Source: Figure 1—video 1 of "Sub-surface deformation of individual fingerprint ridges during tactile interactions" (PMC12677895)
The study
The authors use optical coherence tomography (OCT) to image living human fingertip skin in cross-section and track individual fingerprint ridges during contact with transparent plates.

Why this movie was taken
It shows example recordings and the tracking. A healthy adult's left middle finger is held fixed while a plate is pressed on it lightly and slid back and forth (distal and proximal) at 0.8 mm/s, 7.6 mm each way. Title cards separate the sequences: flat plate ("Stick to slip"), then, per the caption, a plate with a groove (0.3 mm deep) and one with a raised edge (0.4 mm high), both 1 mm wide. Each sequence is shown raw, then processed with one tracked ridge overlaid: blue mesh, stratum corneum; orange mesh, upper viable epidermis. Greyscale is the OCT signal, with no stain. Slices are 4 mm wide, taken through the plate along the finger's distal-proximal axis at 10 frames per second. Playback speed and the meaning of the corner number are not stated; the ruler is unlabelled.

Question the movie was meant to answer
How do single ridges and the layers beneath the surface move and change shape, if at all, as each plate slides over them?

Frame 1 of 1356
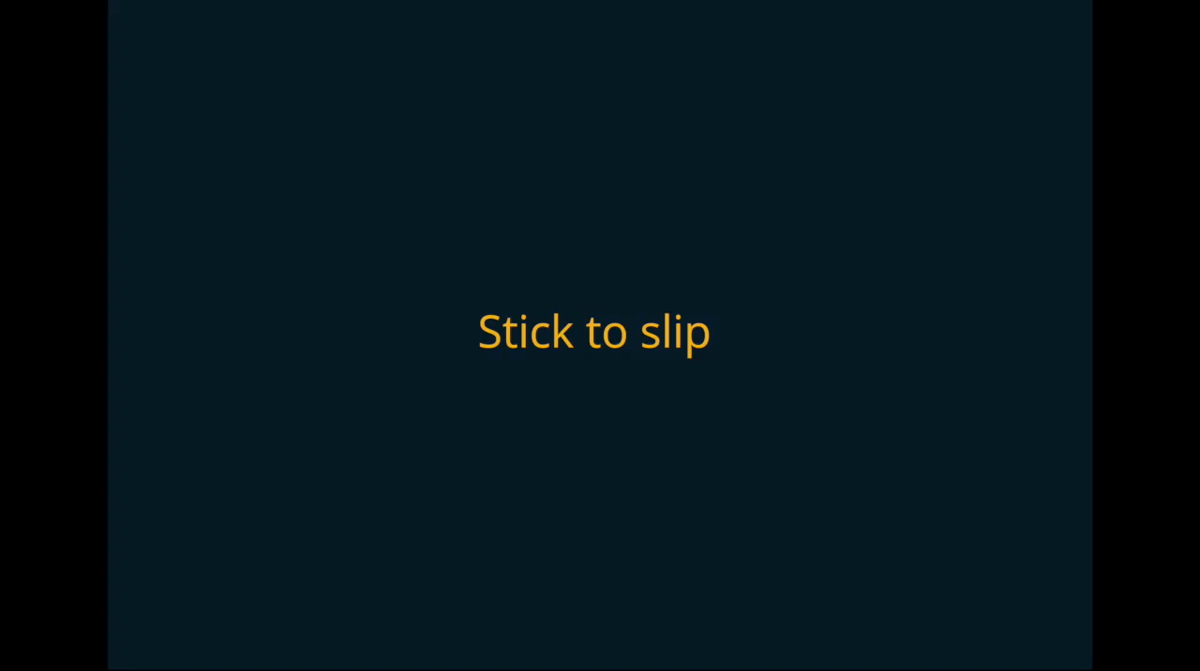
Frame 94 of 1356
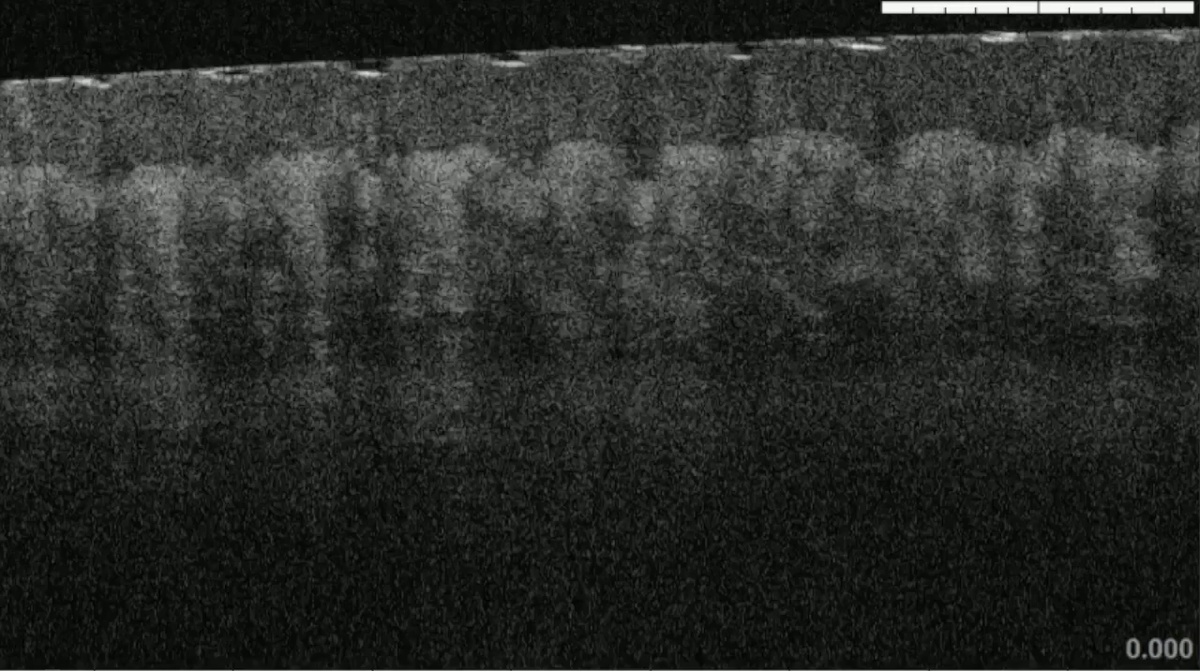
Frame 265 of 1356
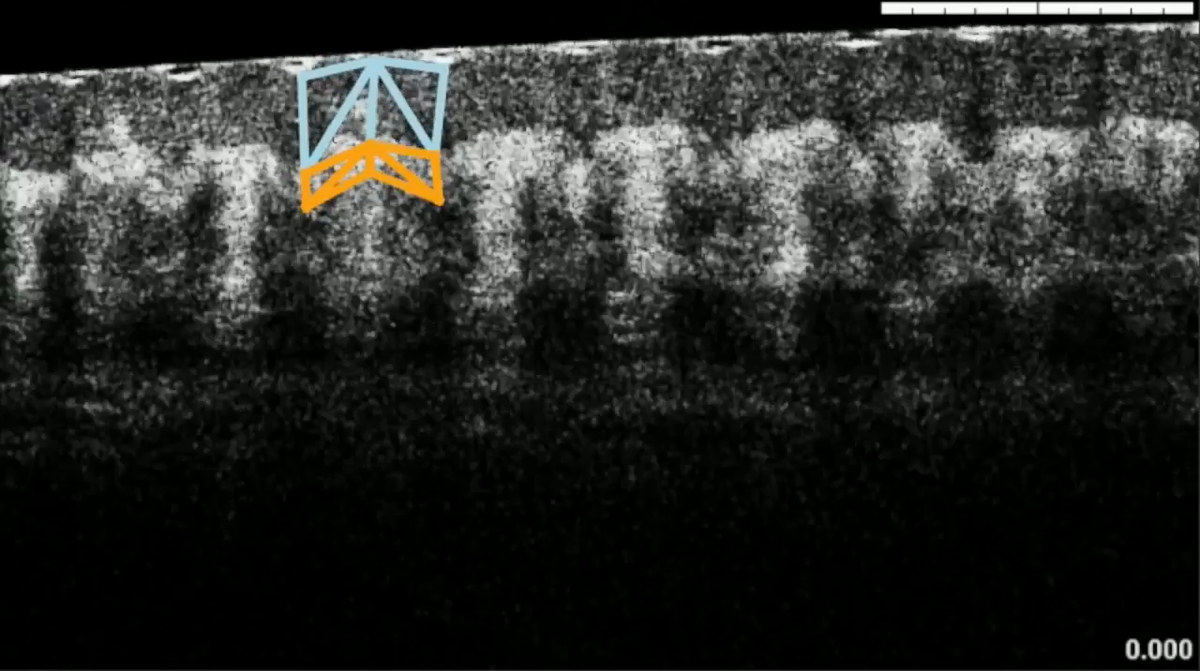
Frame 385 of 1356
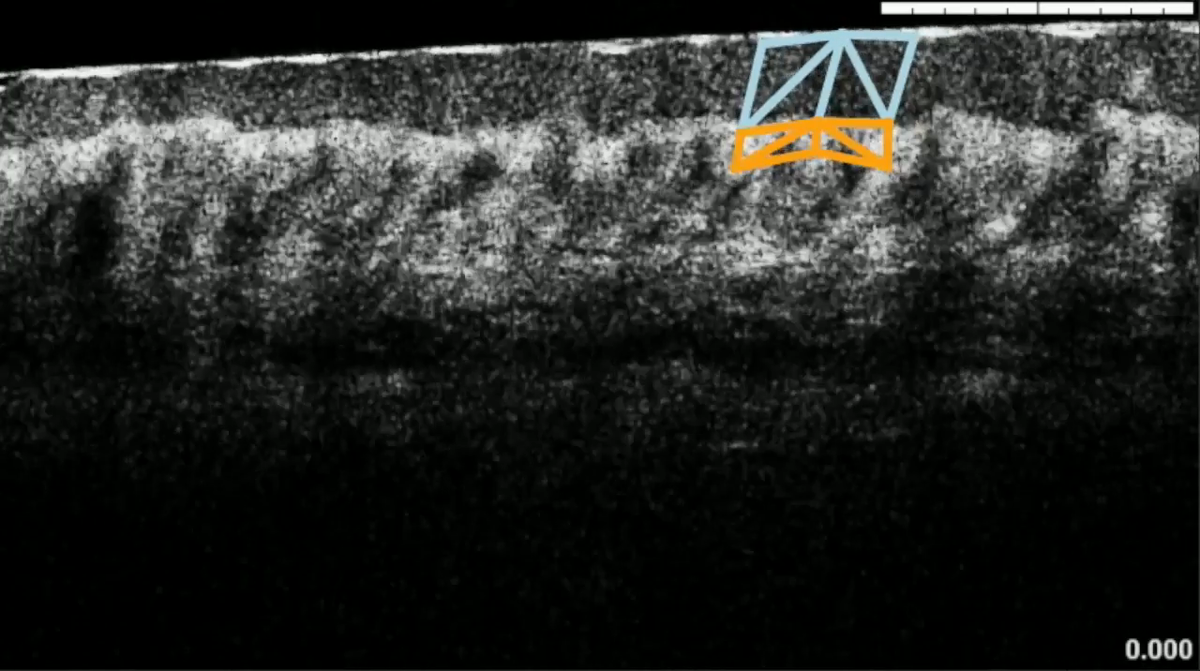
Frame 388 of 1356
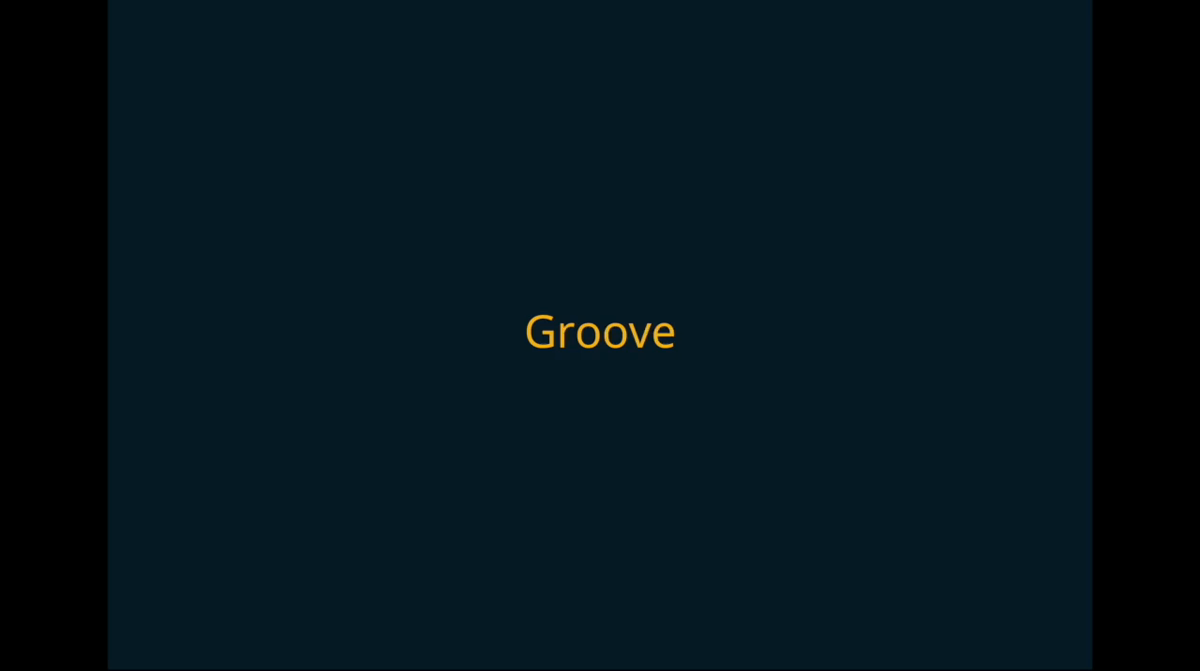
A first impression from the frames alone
On the flat plate the ridge shears mostly after its travel stalls, not while it is carried. Simple stick-then-slip thinking expects a ridge to lean progressively while friction holds it and to spring upright when it slips. The mesh shows the reverse: it is nearly symmetrical and upright during about 1.7 mm of carry (271, still little leaned at 310). By 348-385 it is a parallelogram leaning roughly 15°, outer face ahead, while the ridge drifts slightly backward. Deeper columns change from upright to slanted and blurred. Inference: while stuck, the whole imaged depth travels nearly as a block and the compliance lies deeper. Once slip begins, deep tissue recoils while kinetic friction still holds the crest forward, so shear appears inside the ridge. Receptors in the ridge might then be strained more by slip than by stick.

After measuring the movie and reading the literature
Fingertip skin shears gradually while being dragged
In the one flat-plate pass shown, the tracked ridge outline looks most tilted after the skin stops being dragged, as the paper already plots, but in all three sequences of the film the tissue below falls behind the ridge little by little during the drag itself.

What cannot be tested comes first. The clip shows no plate marker, so stall is only presumed to be slip; the images are single slices, so motion out of the plane is unseen; and there is one flat-plate pass.

The first reader saw a ridge stay upright while dragged and lean about 15 degrees after it stalled, and proposed that deep tissue recoils at slip. The overlay partly agrees. Its lean is -2 to +5 degrees through frames 250-310, but already 8-9 degrees at 313-316 before the stall, then wanders between 3 and 11 before reaching about 16. That last value rests on two of seven redrawn meshes, while the image moves beneath a frozen overlay. The tracker's stated test error before manual correction is about as large as the offset.

I then followed the tissue without the mesh. Relative to the ridge's inner boundary, the deepest trackable layer falls behind steadily during the flat-plate drag, to about 50 pixels, and then changes little. Tracking backward gives the same total, and direct comparison shows the lag early in the drag; late in the drag direct comparison is too poor to use. A rigid-motion null showed almost no bias, but it was cleaner than the real images. The lag occurs in three of three sequences, though it is only about 10 pixels in the groove and edge drags.

Several results speak against a simple shear reading. Columns beneath the ridges become slanted during the flat-plate drag, but not in the edge drag, and in the groove drag they end slanted the other way: one of three. The two slant estimators disagree before the drag and during the stall. The slice itself changes during the drag.

For the reader's mechanism, deep recoil is not seen: after the stall the deepest layer is steady or moves slightly forward relative to the ridge. A small extra late lean of the outer layer remains possible. The other inference fits: internal differences are about 8% of the flat-plate carry, so most compliance probably lies below the image, which is inferred, not seen. Receptor effects are untested.

The paper already has the core. Figure 3B and C show upright stick and leaning slip meshes, the supplement shows that participants vary, and the text gives larger strain at stick-to-slip, little shear in stick, deeper tissue as the likely site, and the receptor link. Figures 1, 2 and 4 with supplements add nothing on this point. What remains is a modest lead: the time course of lag below the mesh during stick.

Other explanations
1. First reader's account: deep tissue recoils at slip while friction holds the crest. Seen for it: final mesh lean (1 ridge), and one SC-band track (half-width 110, step 1) going +2 to +20 px in the stall; direct comparison gives SC +22.6 px over 211-229, though at r 0.07. Against: the deepest band does not move back relative to the ridge; stepwise it is unchanged or slightly forward, and directly it is +6 to +11 px forward. The SC drift shrinks with step 2 (-4.6 to -1.6). Likelihood as main effect 0.1; a small extra late SC lean 0.35. Slip-driven receptor strain: untested.
2. Landmark error or stale mesh. For: stated test accuracy 14.64 px before manual correction, about 66 um, against about 77 um of offset in a 15 deg SC lean; return to 3 deg between updates. Against: the same lean appears in the participant's phase average (Figure 3C). Contributes to the step-like time course 0.6; explains the whole lean 0.25.
3. Out-of-plane slice change. For: similarity falls to about 0.3, and the flat-plate columns visibly change pattern. Against: the lag appears in 3 of 3 sequences in the plate direction. Not testable in 2D. Contributes to the flat-plate slant 0.45.

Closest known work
Nearest: PMC12677895 (source, main text opened): same mesh result, same deeper-tissue explanation, same receptor inference. Left as new: only the time course of sub-mesh lag within stick, which the paper names as a future test (through collagen bundle angle).
PMC8169108 (keyword passages opened): FA-I afferents fire mostly in partial slip; surface strain only, no depth.
PMC4780562 (keyword passages opened): surface strain waves, strain energy rate peaking near full slip; no depth imaging.
PMC4191101, PMC5935679: search listing only; partial slip at the surface.

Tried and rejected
Treating raw and processed clips as two passes: same frames. Mesh crest line as lean measure: swings by tens of degrees. SC texture slant: fit near 0 in the carry. SC-band tracking as a check on the late lean: r about 0.5 stepwise and below 0.25 direct in the stall, result depends on window and step. Column slant as a repeat: fails in groove and edge. My earlier statement that slant is firmly held through the stall is withdrawn: the two estimators disagree there.

